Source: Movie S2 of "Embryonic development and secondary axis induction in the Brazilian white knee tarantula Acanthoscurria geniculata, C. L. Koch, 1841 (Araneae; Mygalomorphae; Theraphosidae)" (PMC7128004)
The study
The author describes tarantula embryonic development using live and fixed embryos, mainly of Acanthoscurria geniculata. Very early eggs of a second tarantula, Brachypelma albopilosum, were also filmed for comparison.

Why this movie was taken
It is part of the basic description of the earliest stages. It shows untreated B. albopilosum eggs, starting at early stage 1, about 24 h after egg deposition. No fluorescent marker is used; colours are the natural appearance. Eggs are glued to a membrane under oil and imaged from the side through a 45-degree mirror at about 25 °C. Two eggs are fully in view, with parts of neighbours at the edges; the pale shapes above them are probably reflections at the oil surface. Whitish, granular material on the egg surface is chorion. At this age, eggs contain yolk and cleavage energids (nuclei with surrounding cytoplasm), beneath a thin outer layer, the cortex. The printed clock runs from 0 to 7140 min, about 15 min per frame. Scale bar 1000 µm.

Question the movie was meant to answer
How do the surface and contents of the egg change during early development, when and where, and do both eggs behave alike?

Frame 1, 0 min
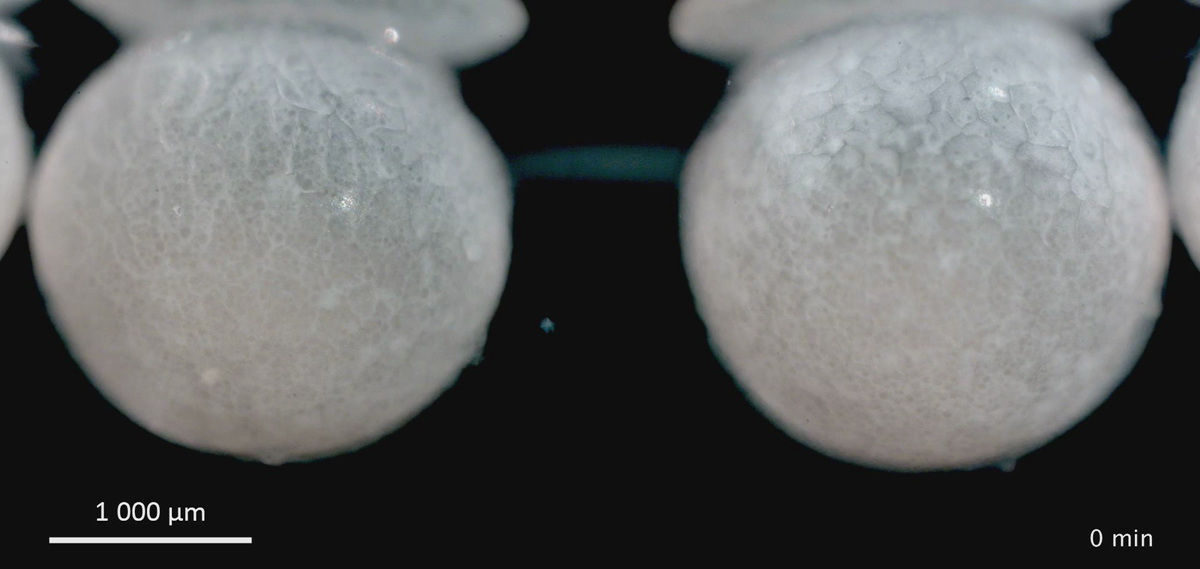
Each of these tarantula eggs is a yolk-filled cell about 2.4 mm across, wrapped in a vitelline membrane and chorion, with a thin cortex of cytoplasm just beneath. In spiders the first nuclei divide deep in the yolk, and the resulting energids travel outward to form the blastoderm. In Parasteatoda, membranes already separate the cells at about the 16-nuclei stage, before the energids reach the surface [PMC4982120]. Whether tarantulas do the same cannot be assumed. Filming two untreated siblings for about five days asks when and where such changes reach the surface, and whether both eggs keep the same schedule.

At about 24 h after laying, both eggs are round and still look like yolk beneath a cortex: a fine pale meshwork surrounds slightly darker grains over much of the visible side, probably cytoplasm between yolk spheres. Neither egg shows recognisable energids or a germ disc, so the nuclei are presumably few and still deep, hidden by opaque yolk. The right egg's cortex is probably already dividing into fields, as sharp-edged polygons fit together over its upper part. The left egg has only ridges there, so the siblings may not be in step; some ridges could be chorion.

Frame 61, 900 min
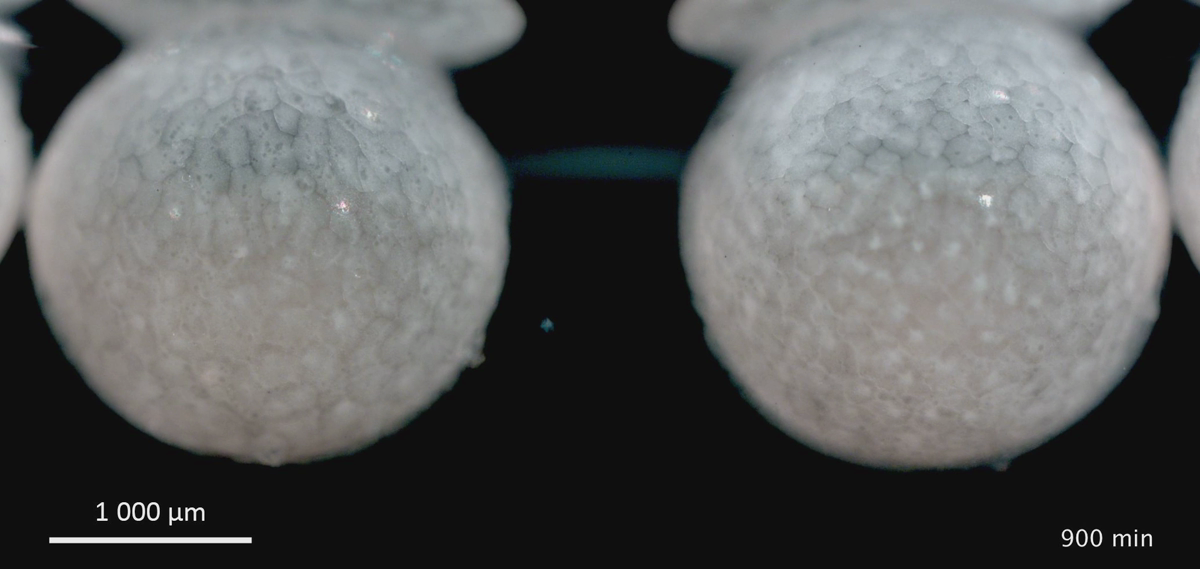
Both eggs are dividing their cortex into polygonal fields, and a burst of internal movement passes through each egg as they do so. In the left egg the pale meshwork fades, and darker boundaries emerge in its upper part from about 300 min, enclosing fields roughly 150-200 µm wide. Its surface then moves about four times faster for a few hours, peaking near 560 min, as the boundaries darken and the fields round up. The right egg already has fields above; its burst peaks near 700 min, crowding and reshaping them. An internal contraction, probably accompanying a round of energid division, would explain such a brief movement under an unchanged outline. The right egg thus trails by 2-3 h at this event, although its upper fields formed first.

Small dark dots stay put inside many fields. The author's companion film of this species reads such dots as the points where strands tie energids to the cortex, so hidden energids may already be linked to the fields. Pale patches, tens of micrometres across, begin just below the right egg's polygons by 150-300 min and spread over its lower half by 750 min, as its burst peaks. They could be energids or cytoplasm pooling between yolk; no nucleus is visible.

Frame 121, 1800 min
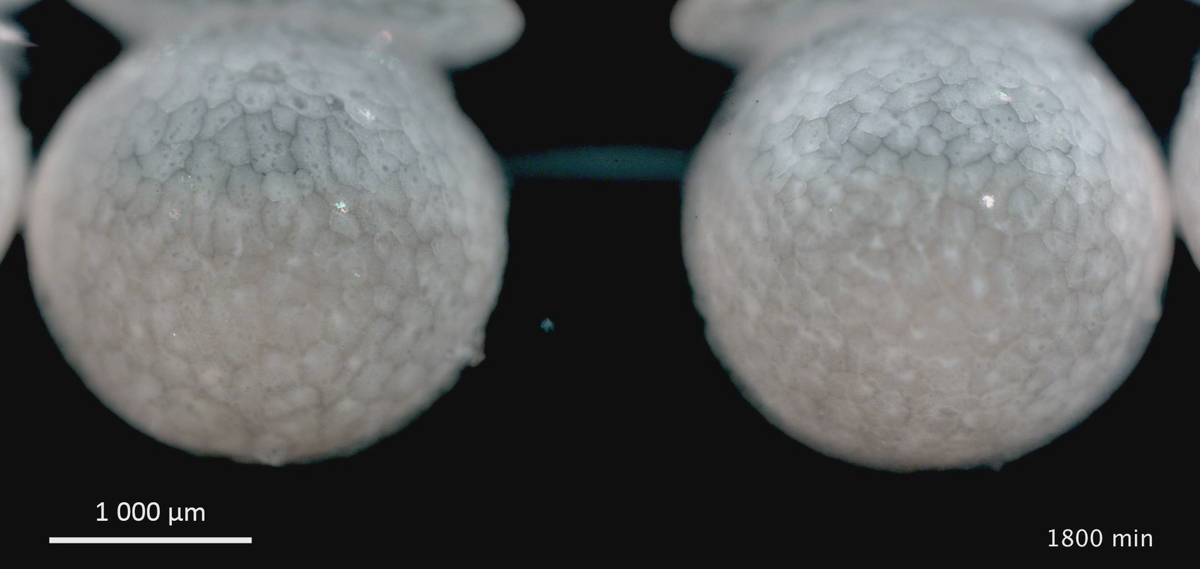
Both eggs continue dividing their surface layer into fields, and the pattern now reaches beyond the upper part. After the early burst the surface grows quiet, then the left egg stirs again, about twice as fast as its resting pace, at roughly 1550-1750 min. Its upper fields sharpen and some become taller, roughly 200 µm across, while matching but fainter outlines replace the mottling over the lower half, clearest from about 1500 min. The burst is weaker than the first and comes about 1100 min after it. A second internal contraction, perhaps with another round of hidden energid division, could produce it. In the right egg polygons extend past the equator, but the lower half stays finely mottled and only begins to stir by 1800 min, so the siblings still differ.

The right egg's round pale patches lengthen and join into short branching streaks from about 1200 min. Cytoplasm collecting in seams between yolk masses would fit, although energids could lie beneath. Without a membrane or nuclear marker, the dark outlines cannot be called cell borders. The polygons do not clearly multiply by splitting, and both eggs keep their size and round outline, so this is rearrangement within the egg rather than obvious cleavage.

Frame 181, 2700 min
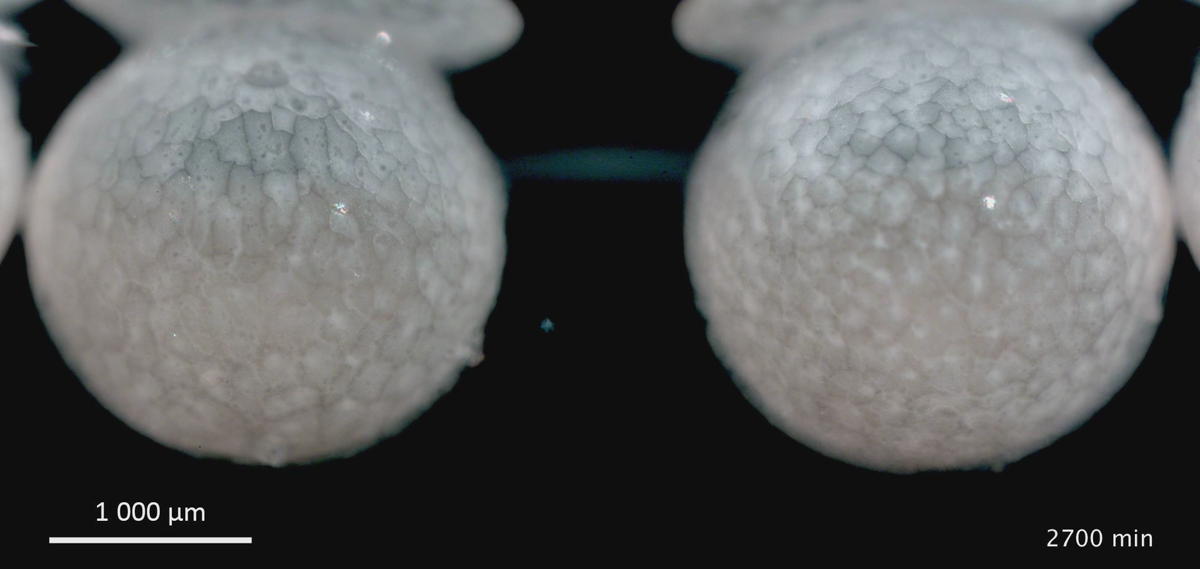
The right egg now goes through the same second burst of movement as its sibling, some 200-300 min later, while the left egg falls almost still. Between about 1800 and 2200 min the right egg's fields around the equator round up and stand out like pale-centred cobbles, and faint outlines reach into its lower half. Internal contraction pressing yolk and cytoplasm outward under the cortex would explain this. The pale patches in the lower half become more separate and rounded, but several streaks just below the equator persist to 2700 min, so cytoplasm is redistributed only in places. Energids may lie beneath the patches, though no nuclei are visible.

The left egg keeps its upper fields with small changes of outline. Near its top a smooth, dark, rounded area, bordered by fields, widens and becomes more distinct. It could be a place where the cortical layer is thin or missing, although a local bulge or a chorion feature is not excluded.

After about 2400 min both eggs are at their quietest so far, and they look more alike. Neither shows clear splitting of fields, a germ disc or overall shrinkage.

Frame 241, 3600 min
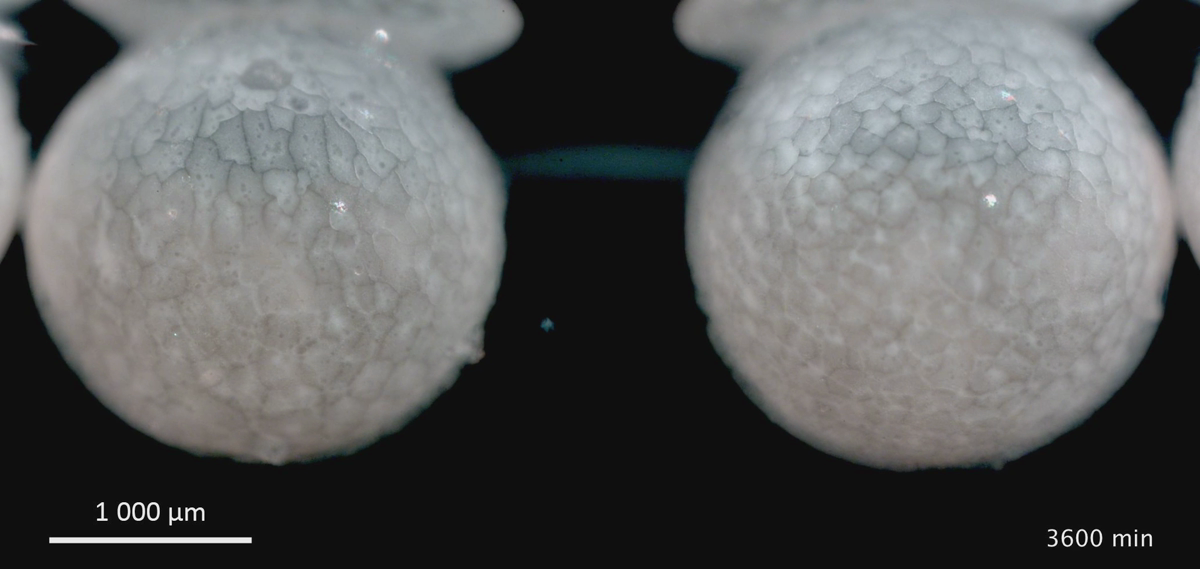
Both eggs leave their upper fields mostly in place while material begins to rise beneath the cortex lower down. In the left egg, a diffuse pale cloud appears on one flank from about 3400 min, without sharp edges and behind the field outlines. In the right egg a broad pale haze grows near one side of the equator over the same period. Energids approaching from deeper yolk would look like this, as blurred cytoplasm seen through yolk, but cytoplasm without nuclei could too.

The left egg's smooth zone below the equator becomes subdivided at the same time: thin pale lines and darker seams sharpen, most clearly after about 3300 min, and outline rounded territories. Above it the same tall polygons persist, and a pale lobe near the equator narrows to a point. In the right egg, many separate pale patches in the lower half fade, and a finer pale mesh surrounds darker patches by 3300-3600 min, so those patches were probably cytoplasm rather than settled energids.

Surface movement creeps up again in both eggs after its lull. Neither shows stepwise splitting of fields, a germ disc or whole-egg contraction.

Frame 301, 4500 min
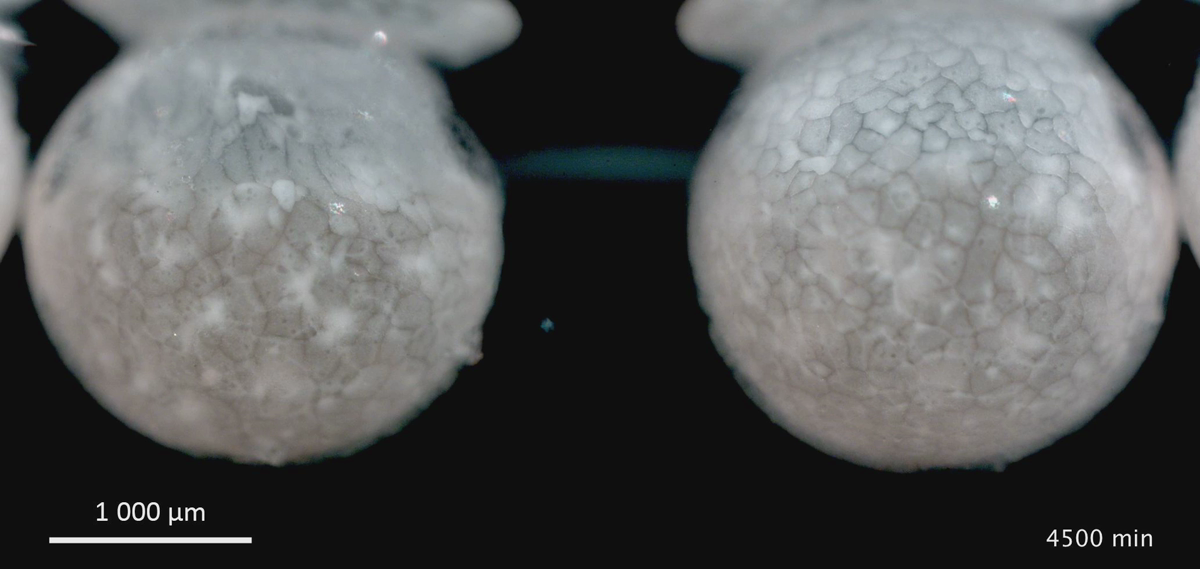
Energids are probably reaching the cortical fields in both eggs and dividing as they arrive. In the left egg, diffuse pale clouds come up below the equator from about 3750 min. The largest elongates at about 4170-4250 min and by 4365 min is two, which stand roughly 240 µm apart as rayed stars by 4500 min; a neighbouring cloud begins to separate into a bright and a dim part. Nuclear division followed by separation of the daughter asters fits this better than cytoplasm merely pooling, though no nucleus is seen. In the right egg a broad central cloud rises by 3900 min, lengthens from about 4350 min and is only two-lobed by 4500 min. The fields above do not split with the clouds: their outlines were there first.

The left egg also starts to contract, its upper surface speeding up sharply from about 4200 min, as the clouds divide. Dark gaps open along its upper flanks, and its upper fields blur and are drawn toward the dark oval near the top. In Acanthoscurria, the author reports, energids fuse with most cortical fields as contraction starts, and the order here is similar. The right egg shows only a small flank gap by 4500 min and keeps crisp upper fields, so it lags by a few hours.

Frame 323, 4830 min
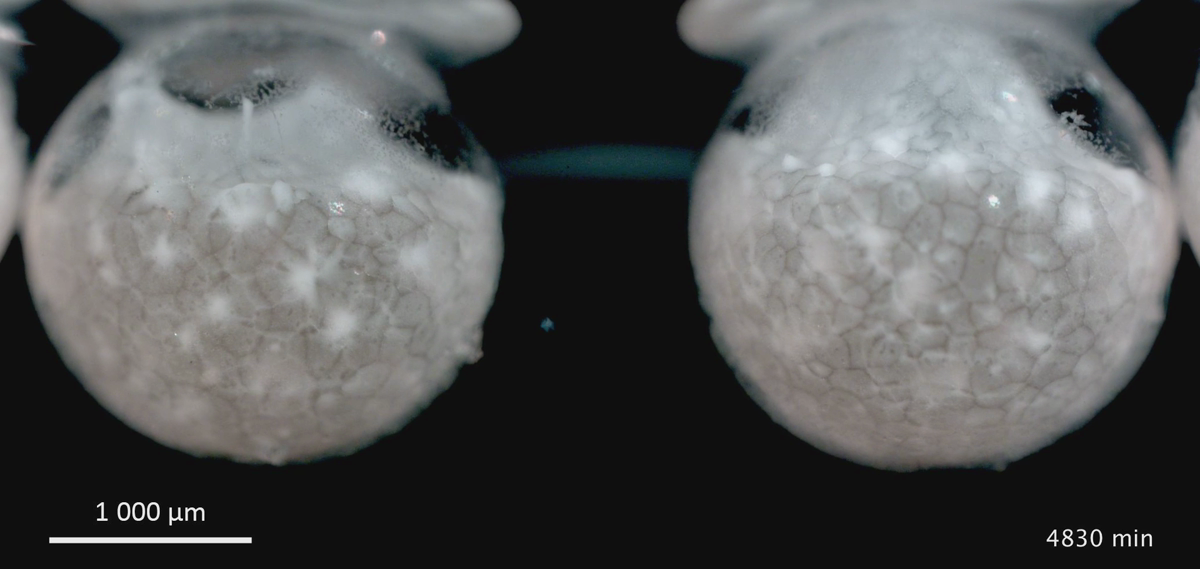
Both eggs are now pulling their upper contents away from the vitelline membrane, which keeps its round outline, so the gap is probably a fluid-filled perivitelline space. In Parasteatoda this space likewise appears when the embryo contracts [PMC4982120]. The right egg's gap on one upper flank grows steadily from about 4560 min, and a second opens on the opposite flank by 4725 min. The left egg extends its flank gap and opens another near the top from about 4665 min. White grains over these gaps are probably chorion left on the membrane. Meanwhile the lower fields stay pressed outward.

The left egg draws out a pale piece of a cortical field beside the dark oval into an upright strand from about 4500 min, and field boundaries converge on its base. The oval is separate: it sinks and narrows with the surface on both sides of the strand, as expected of an opening in the cortical layer. The strand probably remains stuck to the membrane while everything around it withdraws.

The right egg's central cloud finishes separating, giving two by about 4600 min, roughly 300 µm apart. This matches the division its sibling showed earlier. The left egg's daughter stars become more compact.

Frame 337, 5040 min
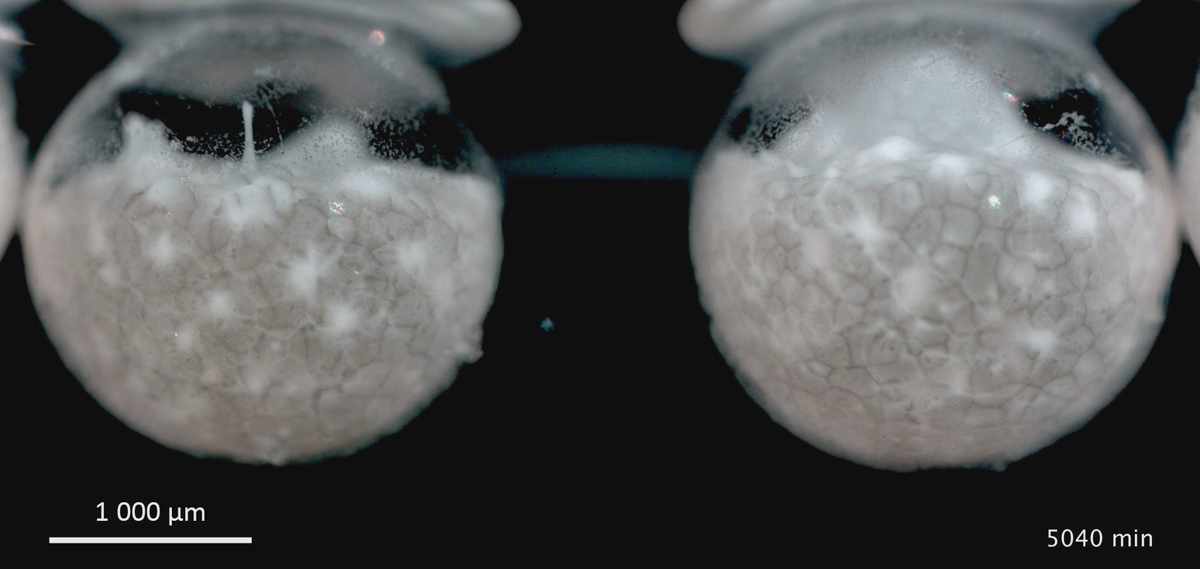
Both eggs keep drawing their upper contents inward, but the material lets go of the vitelline membrane unevenly, as if held at a few sticking points. In the left egg the gap deepens smoothly from 4830 min, leaving two peaks and a thin strand between them. The strand stays anchored at its outer end while its base sinks, stretching to about 300 µm, which supports my reading of it as a remaining attachment. One flank peak appears to come free after about 4965 min and sinks, as expected if it had been under tension. The right egg's two gaps widen, narrowing its upper material into a blunt cone.

The envelope stays round and the lower territories barely move, so fluid is probably being expelled into the perivitelline space by cortical contraction, perhaps with yolk settling. The left egg's stars hold their positions without dividing, and several right-egg patches become more clearly rayed. The probable energids thus seem undisturbed by the withdrawal above them.

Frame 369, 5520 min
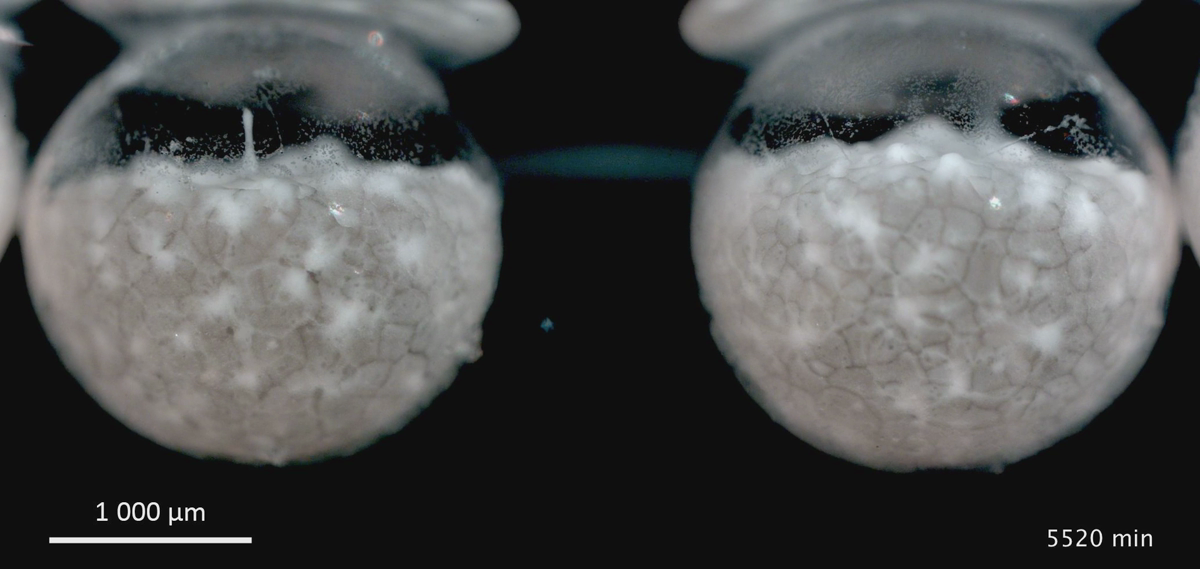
Energids now probably go through another division in both eggs, about 1000 min after the previous one. In the left egg, one star near the middle of the visible side elongates by about 5250 min, and by 5430 min it is two pale centres, roughly 200 µm apart by 5520 min; a neighbour elongates at the same time. In the right egg, a broad central patch resolves into an upper rayed star and a lower patch from about 5280 min. Mitosis followed by separation of the daughter asters would explain this, and the regular interval strengthens the energid reading; a second energid rising from below remains possible. Several stars stay single, and the dark outlines do not split with them, so these fields are unlikely to be one-energid cells.

A small dark hollow opens beside the newly divided left star by about 5430-5520 min, another follows nearby, and both lie on seams. The surface may be parting there as cytoplasm is drawn toward the energids.

The right egg's cone sinks steadily and its gaps join across the top by about 5280 min, giving it a low dome like its sibling's. The left egg has nearly stopped withdrawing: its remaining peaks flatten, and its strand, about 300 µm long until 5300 min, begins to shorten.

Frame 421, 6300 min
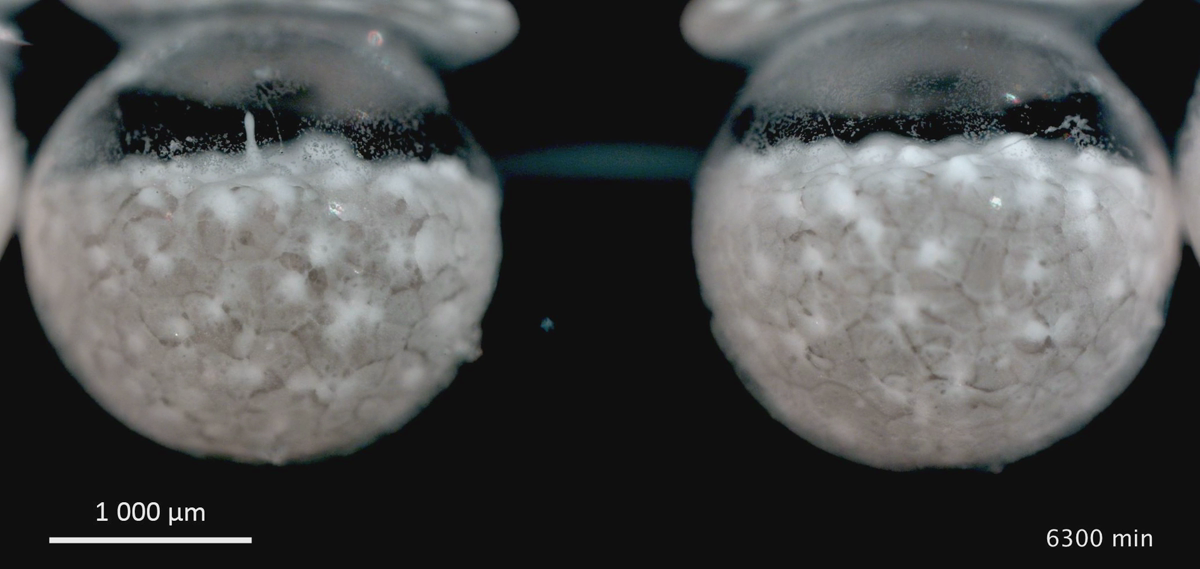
Both eggs finish withdrawing from the membrane, and then their upper surfaces begin to swell back into the gap. The right egg's dome sinks until about 5900 min. After that its top becomes knobbly with pale mounds and rises by roughly 20-60 µm in places by 6300 min; the left egg's top rises by up to about 45 µm. Energid-bearing cytoplasm bulging into the perivitelline space would explain mounds in this position, though uptake of fluid is possible. The left egg's strand shortens to about 210 µm, largely because its base rises with the surface.

Many stars lose their long arms and become compact, bright patches. In the right egg, an elongated patch above the equator resolves into two by about 5900 min. Division would explain this, but so would two neighbouring energids becoming clearer.

From about 5900-6050 min, small dark clefts open along seams beside the right egg's patches, most obviously at one patch that looks two-lobed by 6300 min. The left egg's dark hollows, which opened earlier, widen and multiply. Local tension around energids may be pulling the surface apart along these seams. No closed cell layer or germ disc is evident.

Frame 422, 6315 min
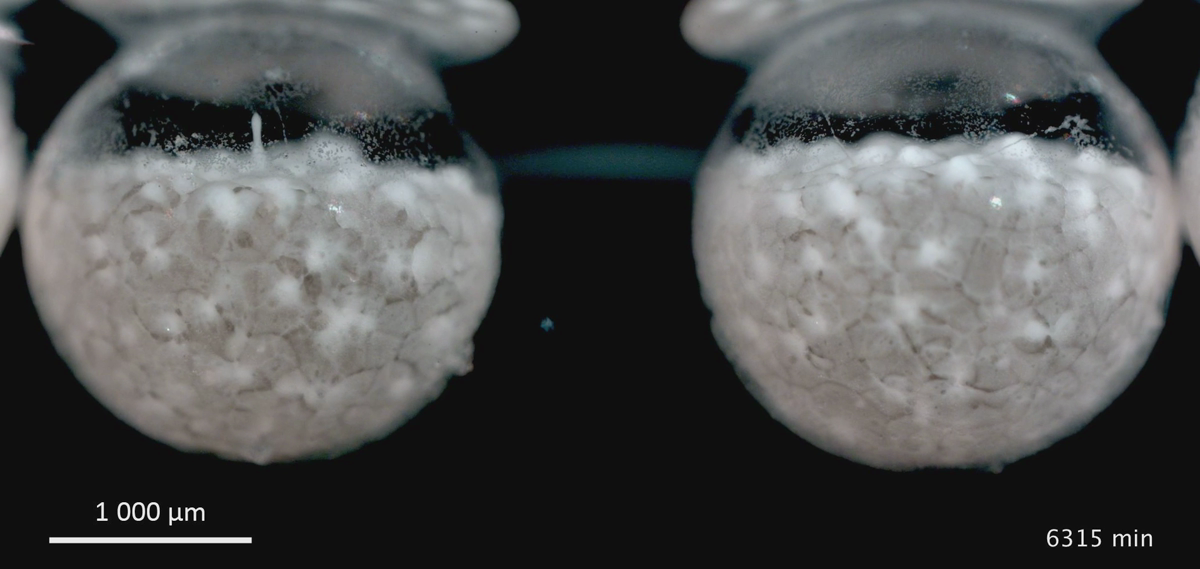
The left egg has probably just rolled slightly as a whole, rather than moved its contents internally. Within one 15-minute interval, the chorion nubs on its lower flank and underside, the grains over the fluid gap, the strand and the stars all turn together by roughly 4°, clockwise as we view it. The stars keep their spacing, so the probable energids did not migrate. A likely cause is a slip at the glued support, perhaps helped by a shifting yolk load; a cortical flow would instead have carried the contents past the membrane.

The upper surface tilts along with the egg, suggesting that cortex and packed yolk hold its shape for at least this long, rather than letting it level out like a liquid. One dark hollow below an upper patch looks somewhat larger, perhaps the same local withdrawal continuing.

The right egg shows no comparable turn, and neither egg shows a new division or a clear change in its gap.

